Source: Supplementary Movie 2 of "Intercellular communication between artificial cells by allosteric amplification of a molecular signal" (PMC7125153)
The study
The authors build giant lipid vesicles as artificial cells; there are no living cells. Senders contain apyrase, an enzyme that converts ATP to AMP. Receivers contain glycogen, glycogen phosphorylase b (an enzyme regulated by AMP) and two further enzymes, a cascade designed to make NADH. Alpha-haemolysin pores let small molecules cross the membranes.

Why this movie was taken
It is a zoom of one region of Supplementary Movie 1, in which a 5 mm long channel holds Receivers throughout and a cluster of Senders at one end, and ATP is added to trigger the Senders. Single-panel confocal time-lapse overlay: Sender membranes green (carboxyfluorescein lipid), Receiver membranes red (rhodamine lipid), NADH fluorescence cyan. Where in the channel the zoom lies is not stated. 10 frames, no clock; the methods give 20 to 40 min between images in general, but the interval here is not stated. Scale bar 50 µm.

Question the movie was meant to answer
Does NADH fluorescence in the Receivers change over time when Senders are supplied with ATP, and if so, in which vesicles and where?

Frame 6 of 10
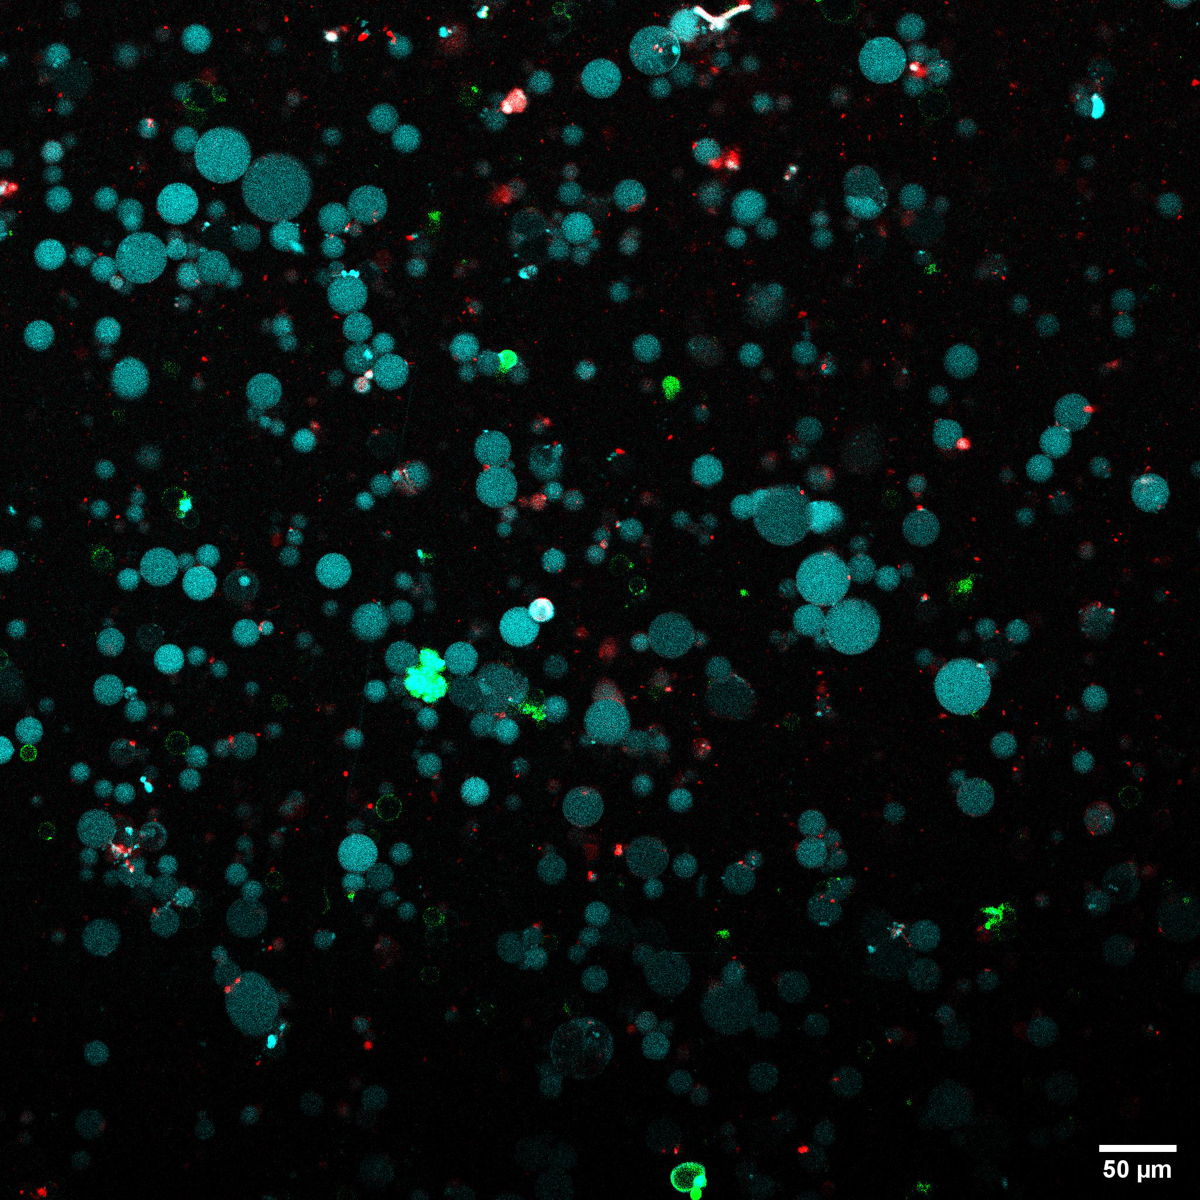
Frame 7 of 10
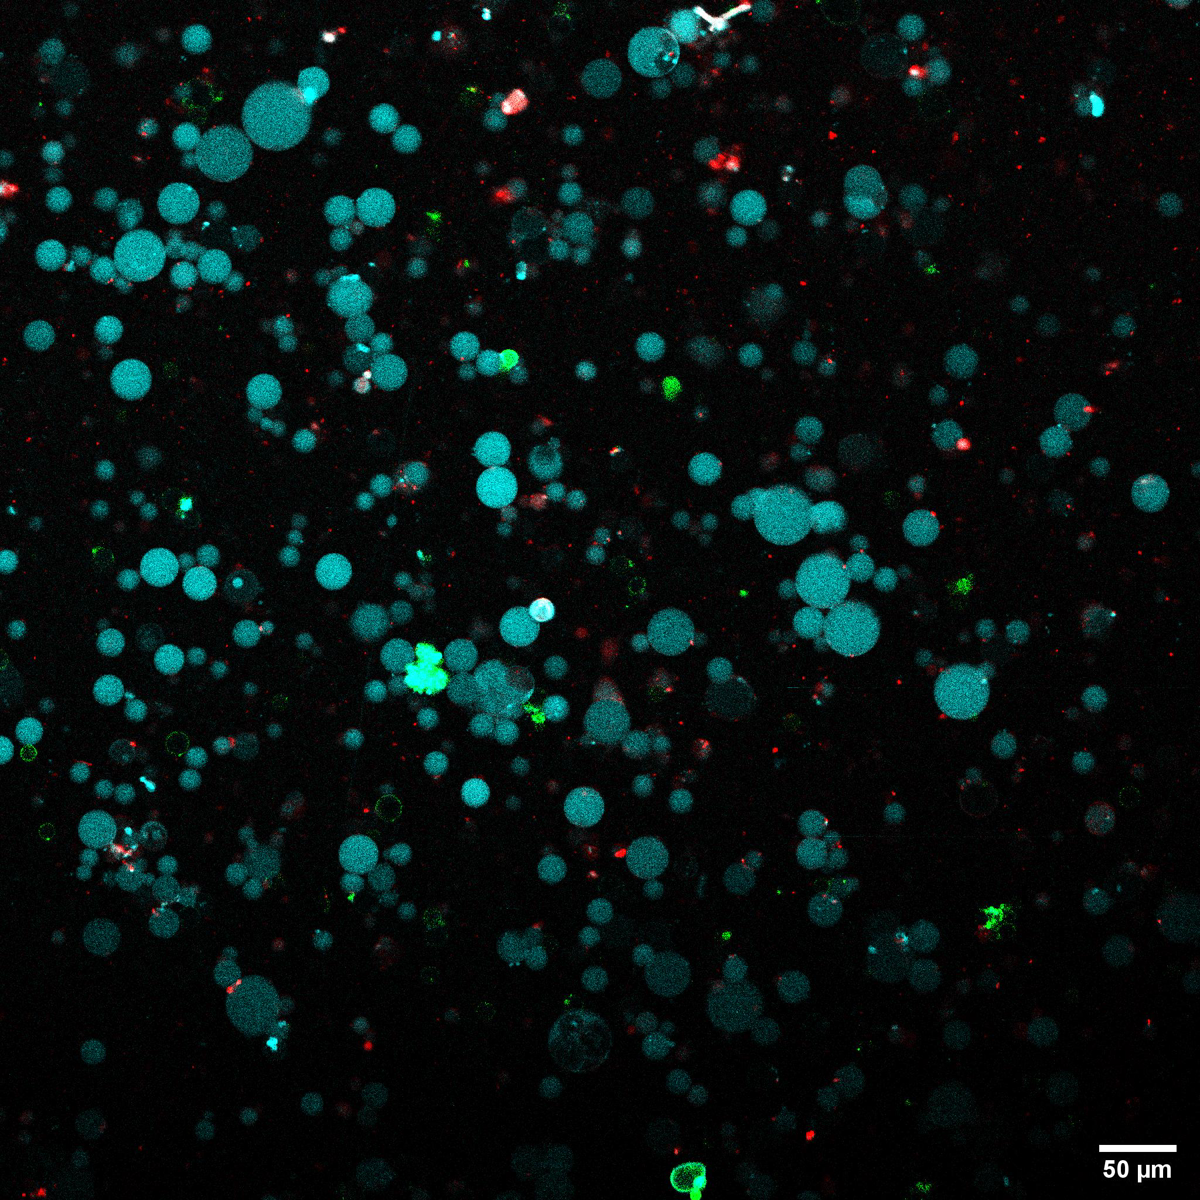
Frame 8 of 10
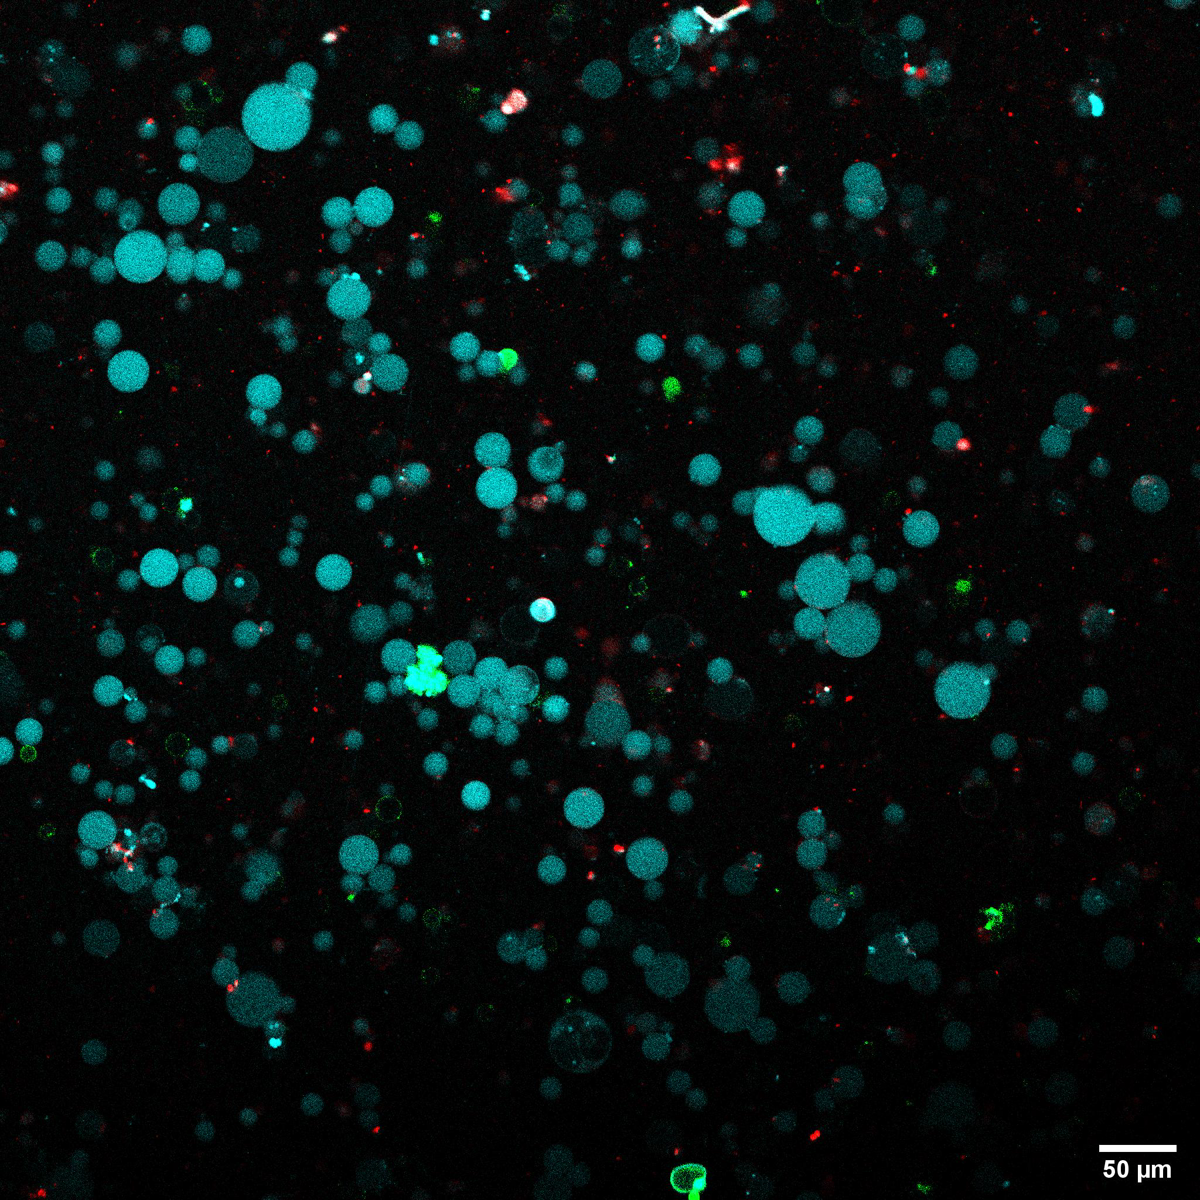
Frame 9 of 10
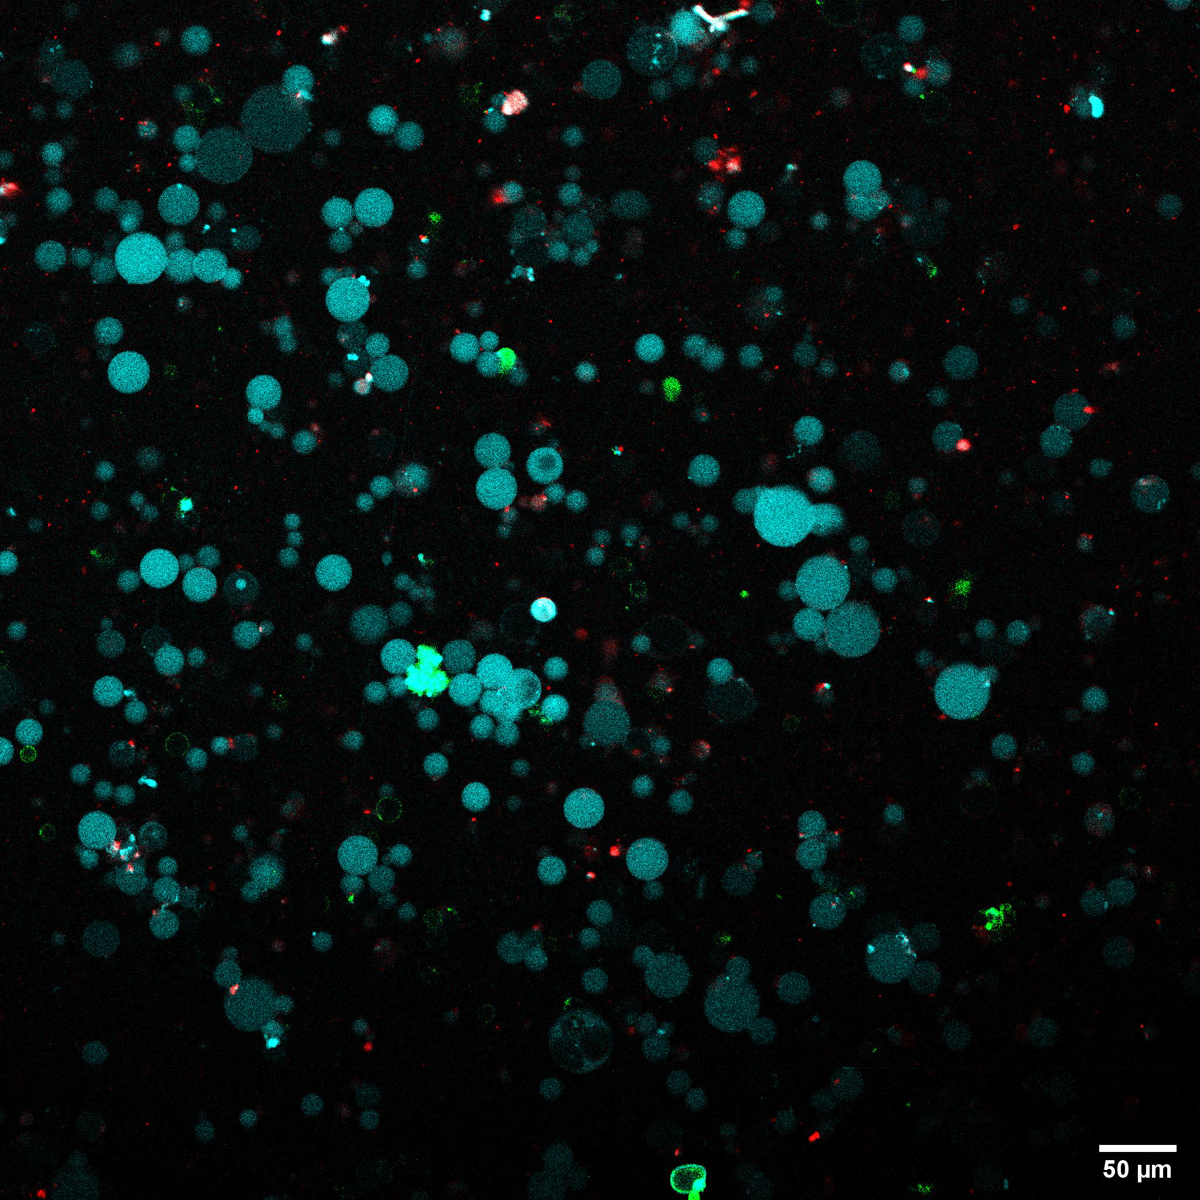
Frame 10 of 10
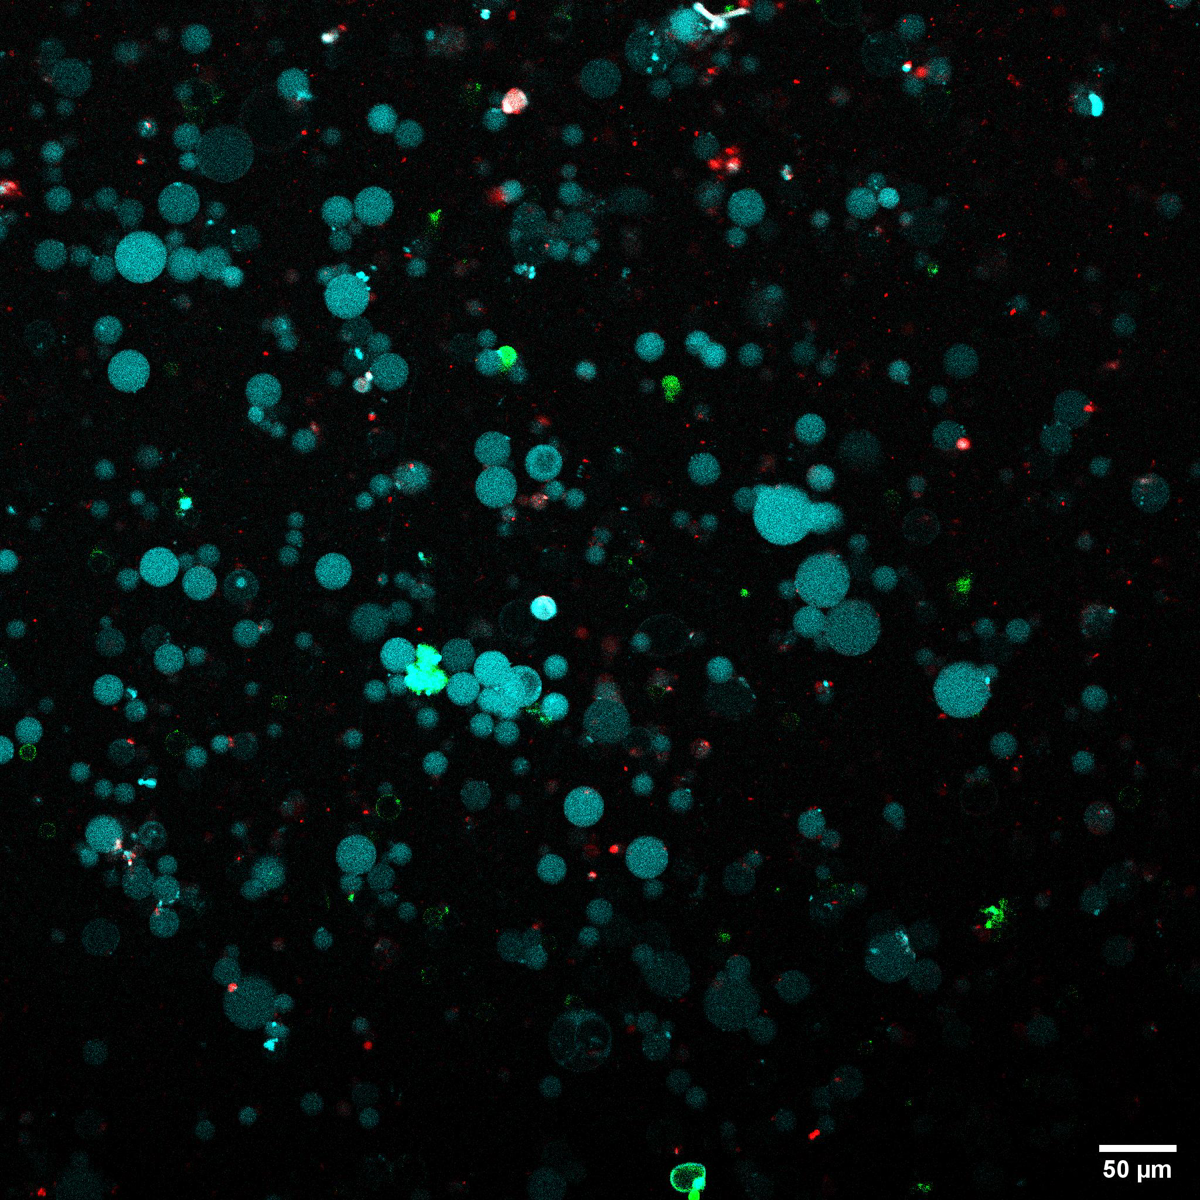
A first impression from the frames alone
Single Receivers lose most of their NADH signal within one interval while their outlines survive. Frames: from frame 7, scattered Receivers turn into faint discs or outlines of about the same size in the same place, while neighbours stay bright. The Receiver touching the very bright small vesicle is filled in frame 7 and dark in frame 8. The notes measured about three quarters lost in the largest pair's late filler between frames 8 and 9. Signal loss local to single vesicles argues against illumination or bath AMP. Inference: sudden pore insertion or a brief membrane opening ended retention. These artificial cells may therefore be limited by membrane failure as well as by signalling.

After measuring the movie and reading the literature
Some artificial cells suddenly empty but keep shape
In about 16 of 773 tracked vesicle steps, an artificial cell lost most of its fluorescent product between two consecutive images while a faint disc or outline stayed in place and its neighbours barely changed, which suggests that its membrane suddenly became leaky.

What this movie cannot show comes first: no second dye was followed and no pore-free control exists, so the cause of emptying is untested.

The emptying itself is real. Receivers normally fill with NADH and then fade slowly. A few go dark within one interval. Of 773 tracked steps, 26 fell below 0.35 of the earlier signal after being bright for two frames; about 16 of these leave a faint disc or outline in place, and about 10 moved, overlapped or are unclear. In the 11 larger cases, 3-27% of the signal is left. The Receiver beside the very bright small vesicle goes from 164 to 5 and stays there; its neighbour is unchanged. The large late filler goes 180, 40, 5, while its touching partner fades gradually. Neighbours mostly keep 82-100%, which argues against bleaching or scaling.

The outline evidence is uneven. It is plain in the best cases, but against random dark sites only 4 of 11 reach p<=0.05, the others 0.067-0.117. Events start at frames 5 to 6, earlier than reported, and two cases were already fading.

It recurs: one clear case in Movie 3, and two in Movie 4, which has AMP added directly and no Senders. In those three cases and the main movie, toxin pores were present by design, so their role cannot be separated.

The best reading is a sudden rise in permeability of single membranes. Sudden insertion of one pore is too little: the large vesicle would need roughly 700-1,400 pores, using assumed diffusion and a 20-40 minute interval; the experiment's figure shows 20 minutes. Fast accumulation of pores or a wider defect both remain. Similar fractional loss in two successive intervals, and possible partial refilling in two cases, speak against a wide opening that empties the enzymes. A lasting leak explains the failure to refill elsewhere equally well.

The paper attributes the decline to 'gradual efflux'. Yet its Supplementary Fig 12 plots two abrupt drops among twelve Receivers, without comment, and its notes stress uneven toxin insertion. Figures of this experiment end at 130 minutes and do not mark emptying. All-or-none leakage is a recognised class. What is left as new is small: outlines survive, and about 2% of steps are abrupt. A co-encapsulated large dextran would decide whether enzymes are lost as well.

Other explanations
1) Filled vesicle left and another took its place: true or not excluded for about 10 of 26 hits, e.g. the large pair pivoting in 6->7. For the about 16 kept cases, a same-place outline or disc argues against it; identity is not proven. 8%.
2) Focus change: would blur; sharp rings remain in the best cases, but some small cases leave only a faint disc, where this is not excluded. 4%.
3) Bleaching, laser drift, display scaling: shared by neighbours, which mostly keep 82-100%. About 1%; may add to the slow field-wide decline.
4) Ordinary steady NADH efflux through toxin pores (paper's account): fits most vesicles and the large vesicle's partner, 172 to 40 over frames 4-10, but not a change from about 5% to 97% loss per interval without a jump in permeability. 6%.
5) Loss of AMP or substrate: stops production, does not remove stored NADH. About 1%.
Triggers such as photo-oxidation or osmotic stress are compatible with the favoured reading and untested (no unlit control).

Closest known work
PMC7125153 (source, opened): SI Fig 12 already plots 2 of 12 abrupt single-Receiver losses, attributed with all decline to gradual efflux. Left as new: only the explicit description that outlines stay, and a rough frequency (about 16 of 773 steps).
PMC12415194 (opened, passages): nearest outside paper; complete leakage in some vesicles and none in others ('all-or-none') as one end of a continuum, for antimicrobial peptides. Differs: other agent, small dye-loaded vesicles, no enzyme cascade.
PMC2998612 and PMC3714968: not opened, seen only as titles in its reference list (single-vesicle all-or-none versus graded); leads.
PMC11481189 and PMC4197780: abstracts only; light-oxidised vesicles forming pores or exploding, and osmotic swell-burst leakage; possible triggers.

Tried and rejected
Threshold counts alone mix emptying with movement; replaced by viewing all 26 hits. Circle refits of small vesicles caught neighbours; replaced by fixed discs. The random-site outline test was only partly positive: 4 of 11 at p<=0.05. 'No refilling proves enzyme loss' was rejected: a lasting leak also holds NADH low, and 2 cases may refill. My first preference for a wide defect (55:45) is withdrawn. Seven searches on single-vesicle leakage, transient pores and artificial-cell heterogeneity found no description of sudden emptying in communicating artificial cells; only the open subset was searched.

